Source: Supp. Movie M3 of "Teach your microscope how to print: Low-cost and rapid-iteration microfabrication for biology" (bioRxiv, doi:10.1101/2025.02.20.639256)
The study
The authors use a fluorescence microscope with a digital micromirror device to print micrometre-scale moulds in 3D-printing resin, cast them in PDMS, and try the resulting structures in several biological applications, including microfluidic chips with narrow constrictions for studying confined cells.

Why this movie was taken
It is the live-imaging example for the microfluidic chip. A REF52 fibroblast expressing a fluorescent F-actin biosensor is in a PDMS channel with a constriction; the channel walls were passivated with non-adhesive PLL-g-PEG, and cells were left to settle for two hours before imaging. Top panel: F-actin signal by spinning-disk confocal, apparently shown with inverted grey levels (darker means more signal). Bottom panel: transmitted-light view of the same field, showing the channel walls and the cell. The printed clock runs from 00m00s to 51m30s over 80 frames (about 39 s apart if evenly spaced). Scale bar 20 µm. No drug treatment is mentioned.

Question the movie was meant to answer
How do the position and shape of the cell, and the distribution of F-actin within it, change over time in a channel with a constriction?

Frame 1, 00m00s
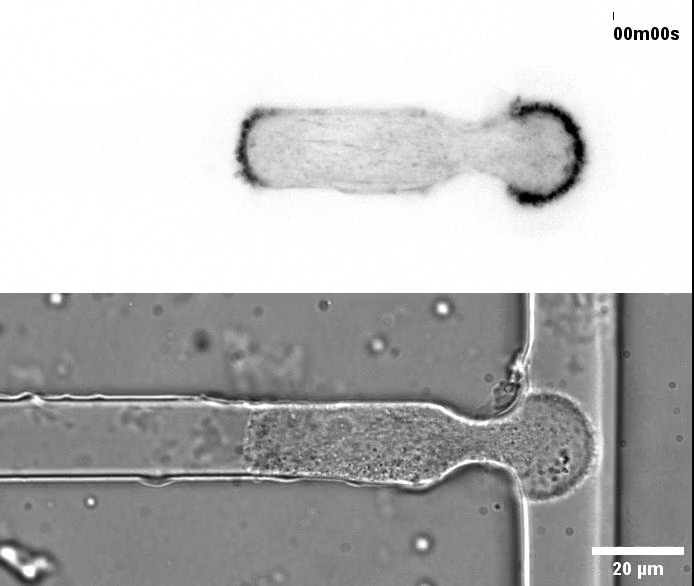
A single REF52 fibroblast is wedged through a PDMS constriction, with its body filling the straight channel and its other end bulging into the wider cross-channel. Fibroblasts usually move by polymerising branched actin behind the leading membrane, gripping the substrate through integrins, and pulling the rear in with actomyosin. Here PLL-g-PEG makes the walls non-adhesive, so stable adhesions should be scarce, and any force transmission probably relies more on wall friction, pressure or residual attachment. The movie asks how actin and cell shape are redistributed under this confinement.

At the start the cell is about 78 µm long and narrows from roughly 17 µm to about 9 µm at the neck. F-actin is concentrated at both free ends: a thick, ragged crescent caps the bulb and a thinner band lines the opposite end, whereas the wall-contacting sides are weakly labelled. The ragged edges suggest ruffling, lamellipodium-like networks, although a contractile cortex could also be dense there. Faint lengthwise filaments cross the body, without prominent stress fibres, as expected with weak adhesion. The stronger cap suggests that the bulb is the dominant front, but one frame cannot show direction; two actin-rich ends may be competing. The nucleus is unlabelled, but a faint F-actin-poor oval about 16 µm long, centred some 30 µm behind the neck, is probably it.

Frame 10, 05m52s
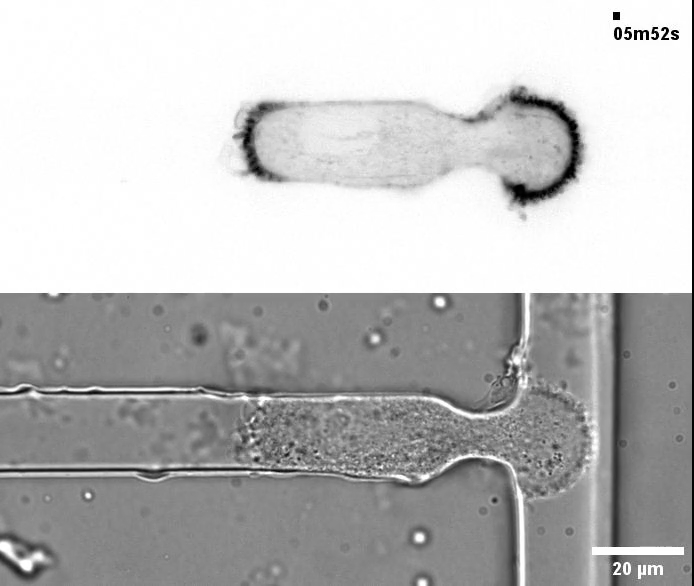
The cell stays lodged in the constriction while its actin cortex and membrane remodel at both ends. Relative to the channel walls the bulb barely advances, so its thick F-actin cap is not producing net movement. If the cap is a polymerising network, little of that activity is being converted into traction on the passivated walls, or the opposite end is resisting it.

In the straight channel, the actin band at the other end rounds up and draws about 1-2 µm toward the neck. Late in the interval, thin, weakly labelled protrusions appear beyond it. They could be ruffles, or membrane that has detached from a contracting cortex; their form does not settle which. The bulb's margin also becomes more ragged, with small projections where it meets the channel mouth.

F-actin gradually builds along one side of the neck, extending the cap backward, probably through local assembly or cortical flow. The F-actin-poor oval that is probably the nucleus stands out a little more but stays in place, within about 1 µm, well behind the constriction.

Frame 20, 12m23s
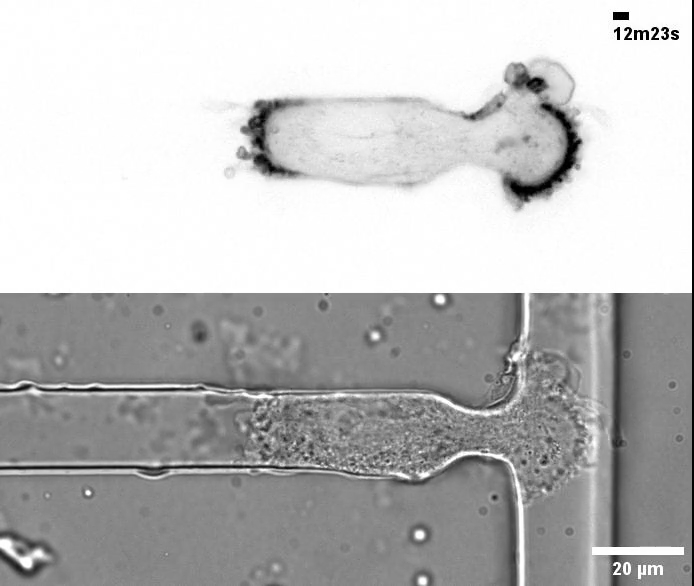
The cell has begun to bleb at both ends, which fits an actomyosin cortex under tension pressurising the cytoplasm. At the bulb's shoulder, a rounded protrusion with a thin, weakly labelled rim appears by 07m49s and swells until 09m07s; 39 s later dense, folded F-actin occupies that site. This fits the known bleb cycle, in which membrane separates from the cortex or the cortex ruptures, then actin reassembles beneath the membrane and myosin pulls it back.

By 12m23s the cap has opened over several micrometres at the same shoulder, and a larger bleb, roughly 8-10 µm across, bulges beside smaller actin-rich ones. This favours local cortical rupture, with cytoplasm probably venting through the weak spot. I would now read the thick caps mainly as contractile cortex rather than lamellipodium-like networks.

The opposite end also blebs, and its actin band draws in another 3 µm or so toward the neck. The probable nucleus shifts forward by a similar amount, about 4 µm, so the body contents move with the rear. The bulb's far edge does not advance and the nucleus is still well behind the constriction, so blebbing has not yet produced passage.

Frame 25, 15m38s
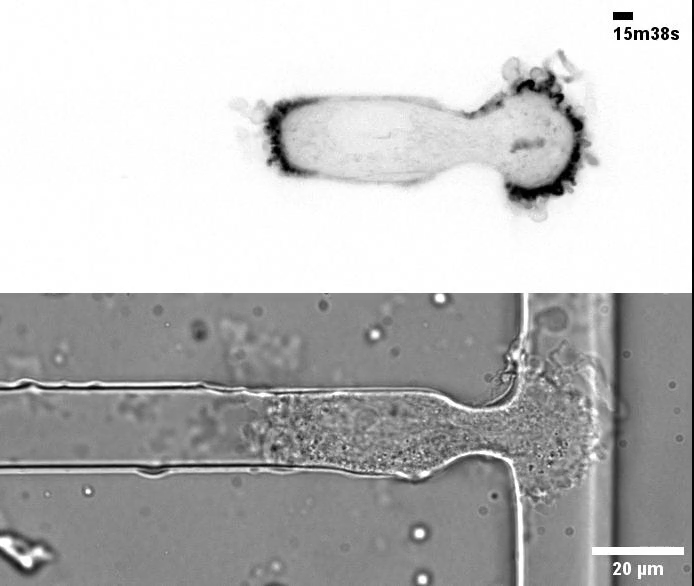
The cell repairs the weak spot at the bulb's shoulder, loses it again, then reseals it farther out. The large bleb collapses within about 39 s, leaving dense, folded F-actin, consistent with cortex reassembly and contraction. By 14m20s a gap separates the neck strip from the cap. At 14m59s the shoulder bulges through, lined by actin-rich arcs with a weakly labelled bleb beside them. By 15m38s scalloped cortex closes most of the gap, leaving the bulb several micrometres broader on that side. Some expansion is thus retained rather than fully retracted.

The opposite actin band meanwhile advances another 3 µm toward the neck, at about twice its earlier rate and shedding no visible cortex behind it. The probable nucleus moves forward by nearly 4 µm with it, still well behind the constriction. Rear contraction probably pushes cytoplasm and nucleus forward into the yielding shoulder, though one optical plane cannot establish volume transfer. The bulb's far edge barely moves. An F-actin patch inside the bulb becomes longer and more strongly labelled; its identity is unclear.

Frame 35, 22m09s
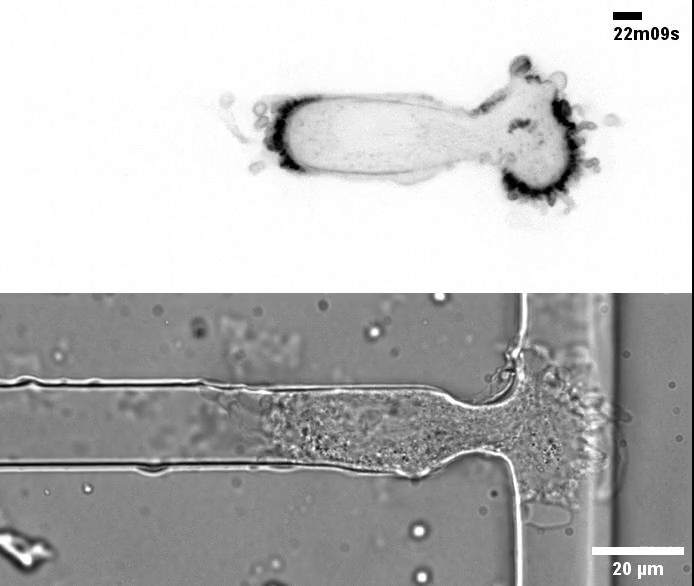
The cell keeps cycling through cortical rupture and repair at the bulb's shoulder without moving through the constriction. Folded, F-actin-rich cortex closes most of the breach by 17m36s, paired round blebs escape at 18m54s, dense arcs partly rebuild by 20m51s, and the gap is open again at 22m09s. Repeated failure at one site suggests a lasting weak spot, perhaps because contraction pulls neighbouring cortex apart faster than actin can reassemble. Both ends also extend weakly labelled, often elongated protrusions, consistent with pressurised membrane outrunning its cortex.

The bulb's internal F-actin patch usually shifts about 2 µm toward the shoulder when the shoulder bulges and returns when it reseals, as expected if cytoplasm surges into each breach and is pushed back.

The opposite actin band rounds and thickens but its advance nearly stops, while the bulb's far edge flattens slightly. The probable nucleus also stalls, moving only about 1 µm. The two contractile ends may now be pressing against each other, with the shoulder relieving pressure. Along the body, a thin F-actin line now lies inside a fainter outer contour, suggesting that cortex is separating from wall-facing membrane.

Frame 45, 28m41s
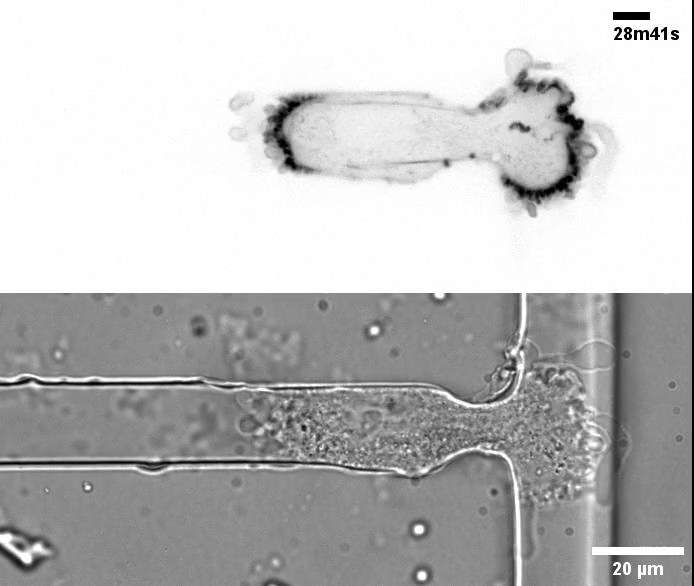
The cell keeps rupturing and repairing its cortex, but the failure site now moves along the bulb. It reseals the shoulder by 23m28s and reopens it by 24m07s, and by 25m25s blebs have spread from there toward the far edge. At 26m43s the shoulder is sealed, while a round bleb 6-7 µm across escapes at the far edge. It is gone 39 s later, with dense cortex back in place and new blebs nearer the shoulder. By 28m41s folded F-actin makes the cap nearly continuous. My earlier reading of one lasting weak spot was too narrow: reinforcing one site may shift tension or pressure to the next-weakest.

The opposite actin band stays put but becomes more scalloped. Near the neck, two F-actin puncta appear by about 22m48s and then hold their places, after the one nearer the bulb has first slipped back about 2 µm. The other sits at the end of a strengthening line along the body. They may be residual wall attachments anchoring a contractile bundle, though no adhesion marker tests this. Neither the bulb nor the probable nucleus makes net progress.

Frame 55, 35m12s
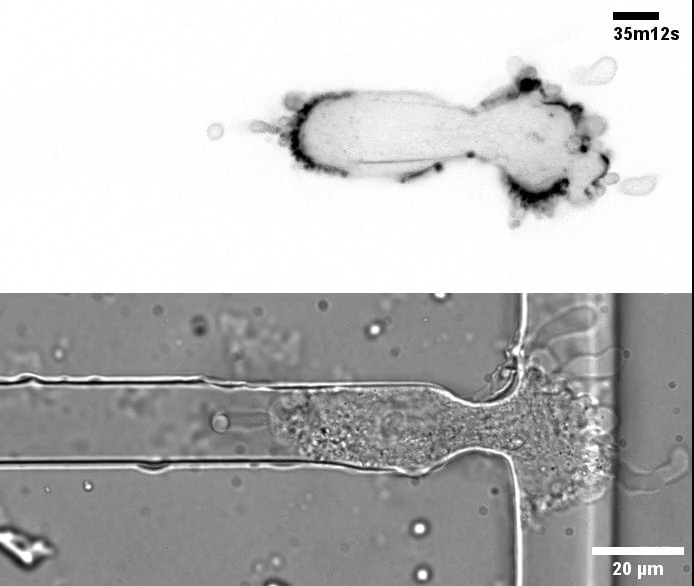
The cell now begins to shift forward: the rear cortex resumes its advance while the bulb yields at its far edge. Breaches open first at the shoulder, where round blebs swell from 29m59s to 31m56s, with a single far-edge bleb at 31m17s. By 33m14s a cluster escapes at the far edge, and part of that site is rebuilt with dense, folded F-actin 40 s later. At 35m12s the cap has split next to its remaining thick segment, and a lobe lined by a new actin arc extends about 5 µm beyond the former margin. The opposite band draws in about 4 µm, mostly late. This fits rear contraction driving cytoplasm into a weakened front, though not yet stable advance.

The probable nucleus moves 4-5 µm toward the neck, still behind it, keeping pace with the rear. Of the two puncta, the one nearer the bulb holds its place within about 1 µm. The other slides about 2 µm backward, away from the neck, and joins a dense wall-facing streak. The first could be a residual attachment; the second looks more like cortex being drawn rearward. The bulb's internal F-actin patch fades, by disassembly or leaving the focal plane. Long, tubular, weakly labelled protrusions reach out from both ends, so they do not mark direction.

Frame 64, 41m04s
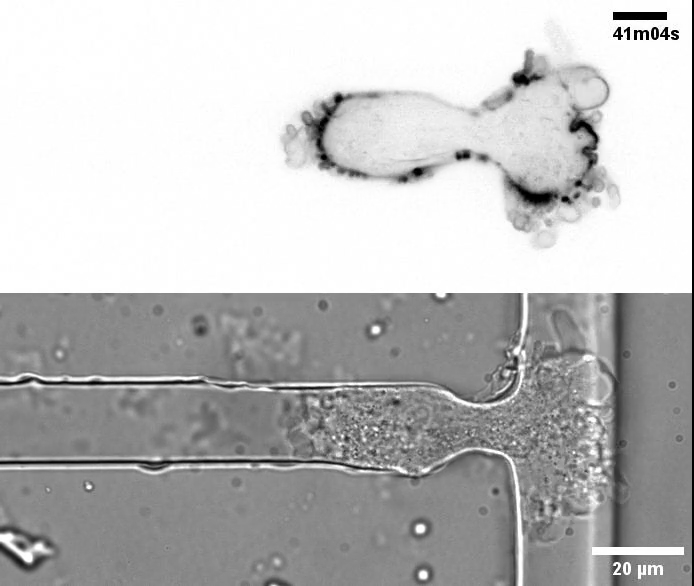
The cell keeps shifting into the cross-channel as its rear makes a sustained advance. The rear actin band moves another 5 µm or so toward the neck, mostly after 37m09s, and becomes thinner and beaded with blebs. The lobe that had escaped at the far edge is lined by dense, folded F-actin by 37m09s, and that edge gains little further ground. The bulb instead broadens sideways, and by 41m04s a bleb about 9 µm across opens at the shoulder. Rear contraction is probably still forcing cytoplasm into the weakest part of the front.

The wall-facing actin streak stays in place while the rear approaches, then condenses into a spot, and more puncta appear along the neck wall. This fits residual attachments, but the streak lies at a dent in the channel wall, so cortex could simply be lodged there.

The probable nucleus moves about 5 µm with the rear. Its F-actin-poor area stretches and tapers toward the constriction, so it is being drawn up to the neck, although most of it is still behind the narrowest point. The bulb's internal patch reappeared at 36m30s, so its earlier fading was not lasting disassembly.

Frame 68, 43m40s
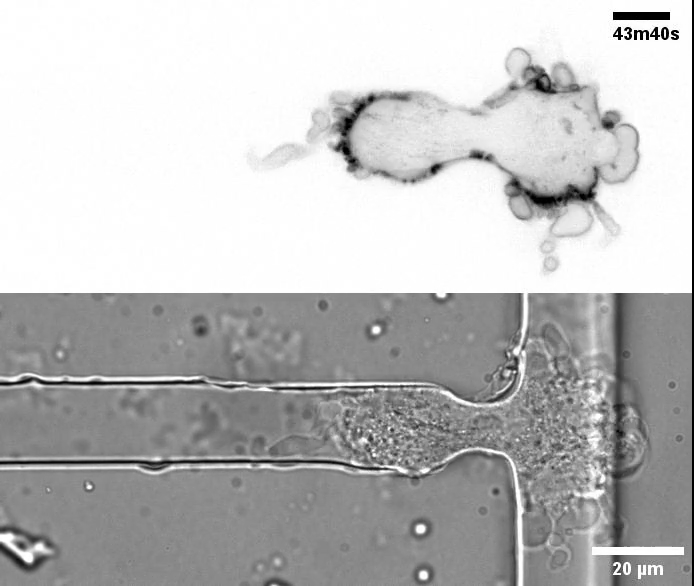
The cell is now pulling its rear into the constriction faster, as its probable nucleus enters the neck. The rear actin band advances about 6 µm in 2.6 minutes, roughly three times its recent average, with a pale membrane tail trailing behind. The F-actin-poor nuclear area moves farther than the rear does, about 10 µm: its tapered tip is in the neck by 43m01s, and by 43m40s it spans the narrowest point, pinched in the middle with one lobe already in the bulb.

The puncta along the neck and the spot at the wall dent slide forward 3-4 µm, so my reading of them as residual attachments, or as cortex lodged at the dent, no longer holds for this phase. Either weak attachments have slipped, or they are dense cortex carried along with the cell. The actin strip on the opposite side of the neck stays put.

The front still vents rather than advancing as a whole. Breaches alternate between the shoulder and the far edge, where by 43m40s a two-lobed bleb extends 8-9 µm beyond the gap in the cap. Contraction at the rear probably feeds it. This bleb lies beyond the line that looks like the cross-channel's far edge, so that line does not wall the cell in and may be a step in channel height.

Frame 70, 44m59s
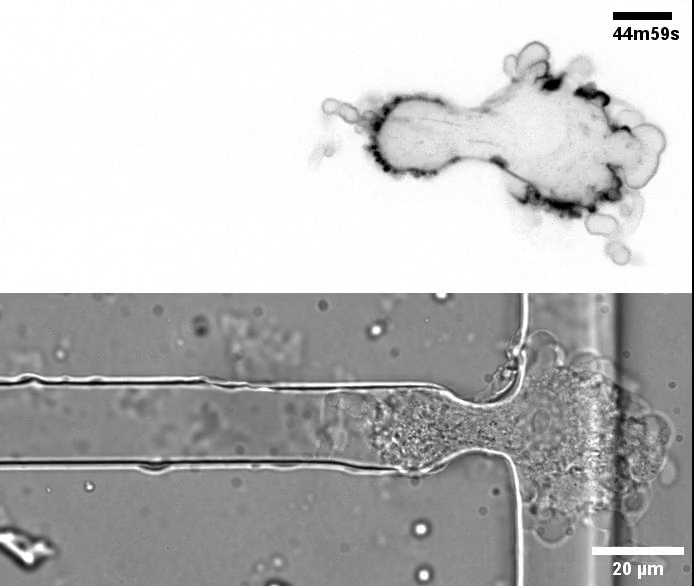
The cell is now pouring through the constriction, and its probable nucleus leads. The smooth, F-actin-poor oval that was pinched across the neck at 43m40s is already rounded up just inside the bulb by 44m19s, and lies deeper there by 44m59s. The rear actin band advances about 7 µm in 79 s, more than doubling its rate again, with most of the movement after 44m19s, once the oval is out. In other cells the nucleus is slow to enter a narrow channel and then accelerates through it [PMC11338266], so its release could explain the acceleration. A shrinking rear lobe would also press harder for the same cortical tension, and the nucleus is unlabelled here.

Neck puncta and the former dent spot slide forward another 4 µm or so, favouring cortex carried by the cell over fixed anchors. Lengthwise filaments run into the neck, perhaps aligned by flow or tension.

The front still vents by turns: the far-edge breach is rebuilt with dense F-actin as a corner opens by 44m19s, then the corner is rebuilt and the far edge reopens. The cortex there nevertheless gains several micrometres. Granular cytoplasm now follows the blebs beyond the apparent channel edge.

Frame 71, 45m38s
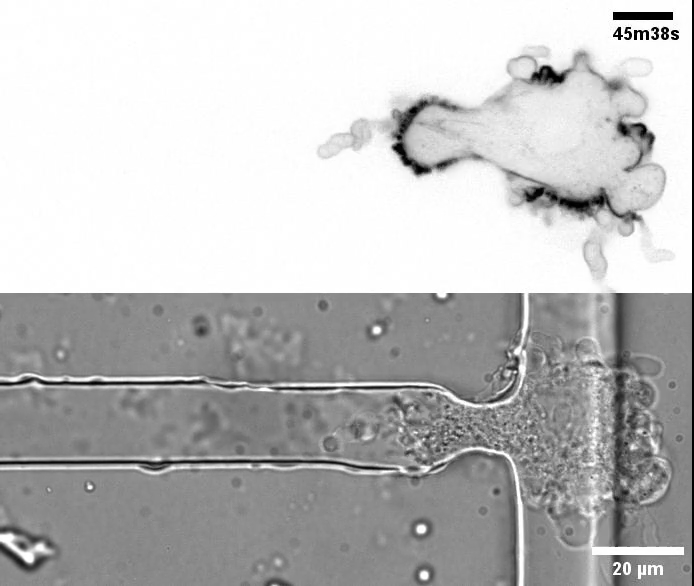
The cell keeps driving its rear into the constriction at high speed: the rear actin band advances about 5 µm in 39 s, roughly matching the fast late phase of the last interval. The band thickens as the rear lobe shrinks, consistent with cortex contracting and squeezing cytoplasm forward, while a pale, beaded membrane tail is left behind in the channel. Faint filaments now fan from the rear pole into the neck; they may be bundles under tension or folds in the shrinking cortex.

In both views the probable nucleus lies another 4-5 µm deeper in the bulb, supporting its passage. The dense neck spot thins into a line continuous with the cap, again unlike a fixed anchor.

The front converts part of its venting into advance. Dense, folded F-actin rebuilds the central far-edge breach several micrometres farther out, retaining ground, while a round bleb about 9 µm across opens beside it and another cap segment gives way to thin-rimmed blebs. The outermost membrane barely advances.

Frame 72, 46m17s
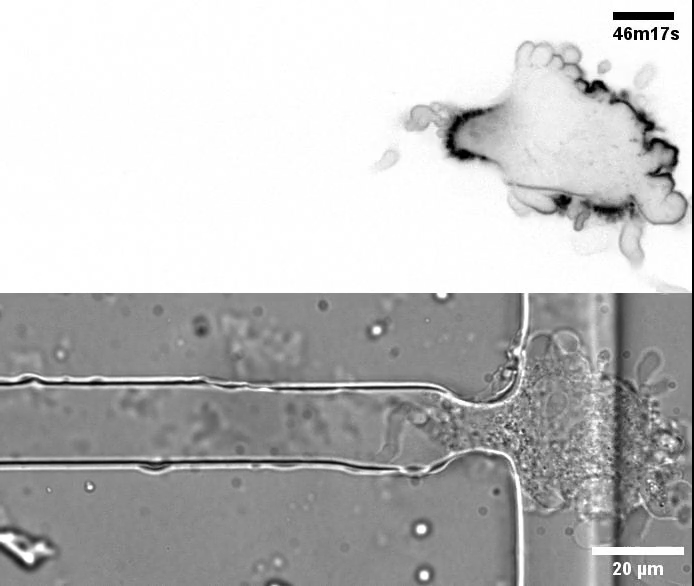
The cell snaps its rear into the constriction's entrance: the rear actin band advances about 11 µm in 39 s, roughly double the previous interval. The round rear lobe collapses into a short cone under dense cortex, consistent with contraction emptying it forward as resistance falls. Diffuse F-actin now hazes the cone where filaments had fanned out; this may be curved cortex entering the focal plane rather than new assembly. The pale membrane tail shortens and leaves a separate-looking piece behind.

The front now advances with the rear, its outermost membrane gaining at least 5 µm before it meets the edge of the field. Dense, folded F-actin recaptures the blebs along the far edge into a nearly continuous cap, while the shoulder's dense clump gives way to thin-rimmed blebs. Beside the neck, membrane bulges outside a persisting F-actin line, which favours cortex-membrane detachment over cortical rupture there.

The probable nucleus shifts a few micrometres toward the shoulder rather than deeper, suggesting it is clear of the neck and carried by internal flow.

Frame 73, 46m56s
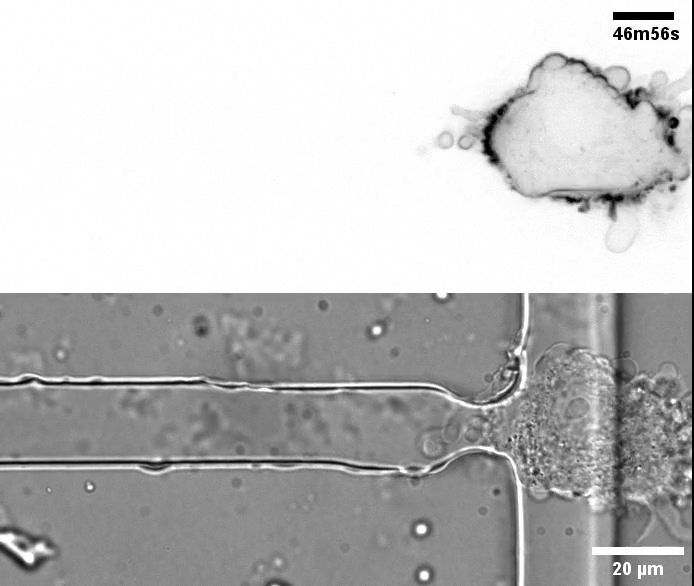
The cell pulls its rear through the narrowest part of the constriction: the actin band advances another 8 µm or so in 39 s, somewhat slower than before but still fast. The short rear cone opens into a blunt arc, as expected when confinement eases and the tense cortex can widen. Its internal F-actin haze vanishes with it, favouring curved cortex passing through focus over new assembly.

The probable nucleus lies about 4 µm deeper, so it now moves with the cell body. Cortex rebuilds along the shoulder, where F-actin lines the former thin-rimmed blebs and the margin draws in, while dense tufts replace the bulge beside the neck. New blebs swell nearby and the front cap is still broken; the front reaches the field edge, so its full advance cannot be measured.

The membrane tail shrinks to a thread and two round profiles, and the piece I called separate is gone from its old site; it was probably still tethered out of focus and pulled along.

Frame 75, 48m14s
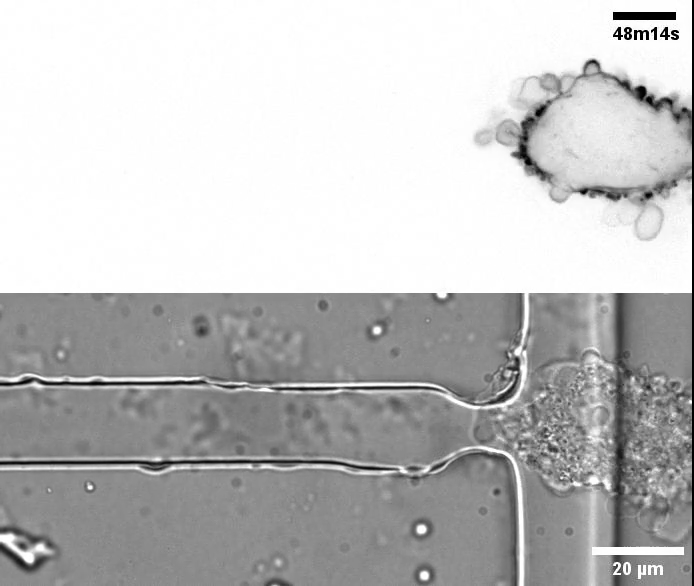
The cell frees its cortex-bounded body from the constriction: the rear actin band advances only about 2 µm in the first 39 s, then about 6 µm by 48m14s, reaching the cross-channel entrance. Only F-actin-poor blebs and membrane tail remain in the neck, dragged along with the rear. The probable nucleus moves another 5 µm or so with the body, so this is largely whole-cell translocation. Rear contraction and release from confinement probably drive it, though fluid pressure in the chip could contribute.

Cortical tension evidently persists outside the neck, because blebbing continues around the visible perimeter. The bulging shoulder retracts as its F-actin rim is replaced by smaller blebs, while the broad actin-lined bulges along the front become compact, F-actin-rich beads, consistent with reassembly and retraction. The rear band also breaks into beads.

One large lateral bleb remains F-actin-poor throughout and travels about 6 µm with the cell; its cortex is not being rebuilt as quickly as elsewhere.

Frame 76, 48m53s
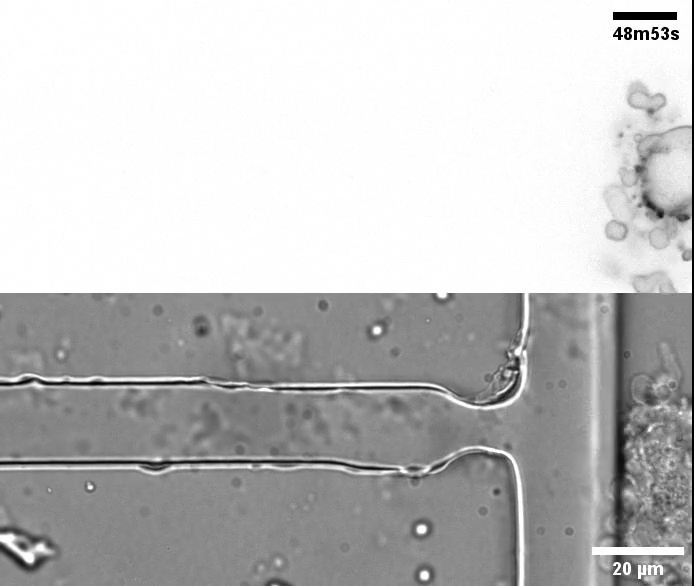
The cell has come free of the constriction and is probably being carried away, rather than migrating. Its rear cortex shifts about 26 µm in 39 s, more than four times the previous interval, and the body also moves sideways along the cross-channel. Fibroblast crawling is far slower, and contraction against the neck cannot account for this because no cell material remains there. On non-adhesive walls, even a weak fluid current could sweep a detached cell along. I therefore give flow more weight in the preceding whole-cell movement than I did at 48m14s. The cell's front has been outside the field, however, so a pull from an unseen attachment cannot be excluded.

The body lies beyond the apparent channel edge, which may be a step into deeper space. Its F-actin outline is smaller than its granular profile in transmitted light, so the confocal plane probably now cuts the cell near a pole, after tilting, rolling or a change in height. The patchy cortex and isolated, F-actin-poor blebs therefore show neither cortex loss nor shedding, though blebbing clearly persists outside confinement.

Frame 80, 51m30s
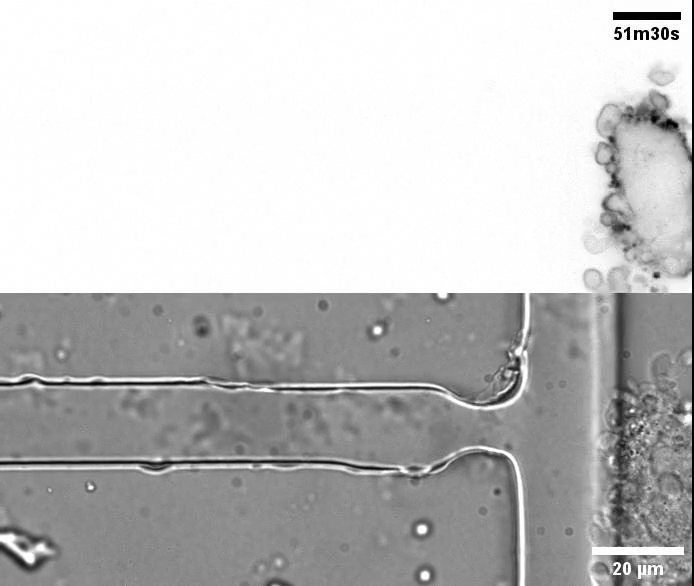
The cell has stopped travelling and now blebs around its visible perimeter, so it looks tense but not polarised. Its actin-rich edge moves back toward the neck by about 5 µm in the first 39 s, then holds almost still. Flow still best explains the earlier jump, but it was probably a brief pulse, or the cell has since settled against a surface.

The actin outline lengthens from roughly 20 to 34 µm. Much of this comes with that first shift, as the confocal plane cuts a wider section, supporting the pole reading.

F-actin-rich beads, probably small retracting blebs, now stud the cortex. One large bleb persists for about 80 s before smaller, actin-rimmed folds occupy its site, while another opens at a corner by 51m30s. Blebbing thus does not need the neck, though it may reflect lasting stress from confinement or weak adhesion. The two F-actin caps have given way to a beaded rim, without visible stress fibres or spreading, although part of the cell lies outside the field.

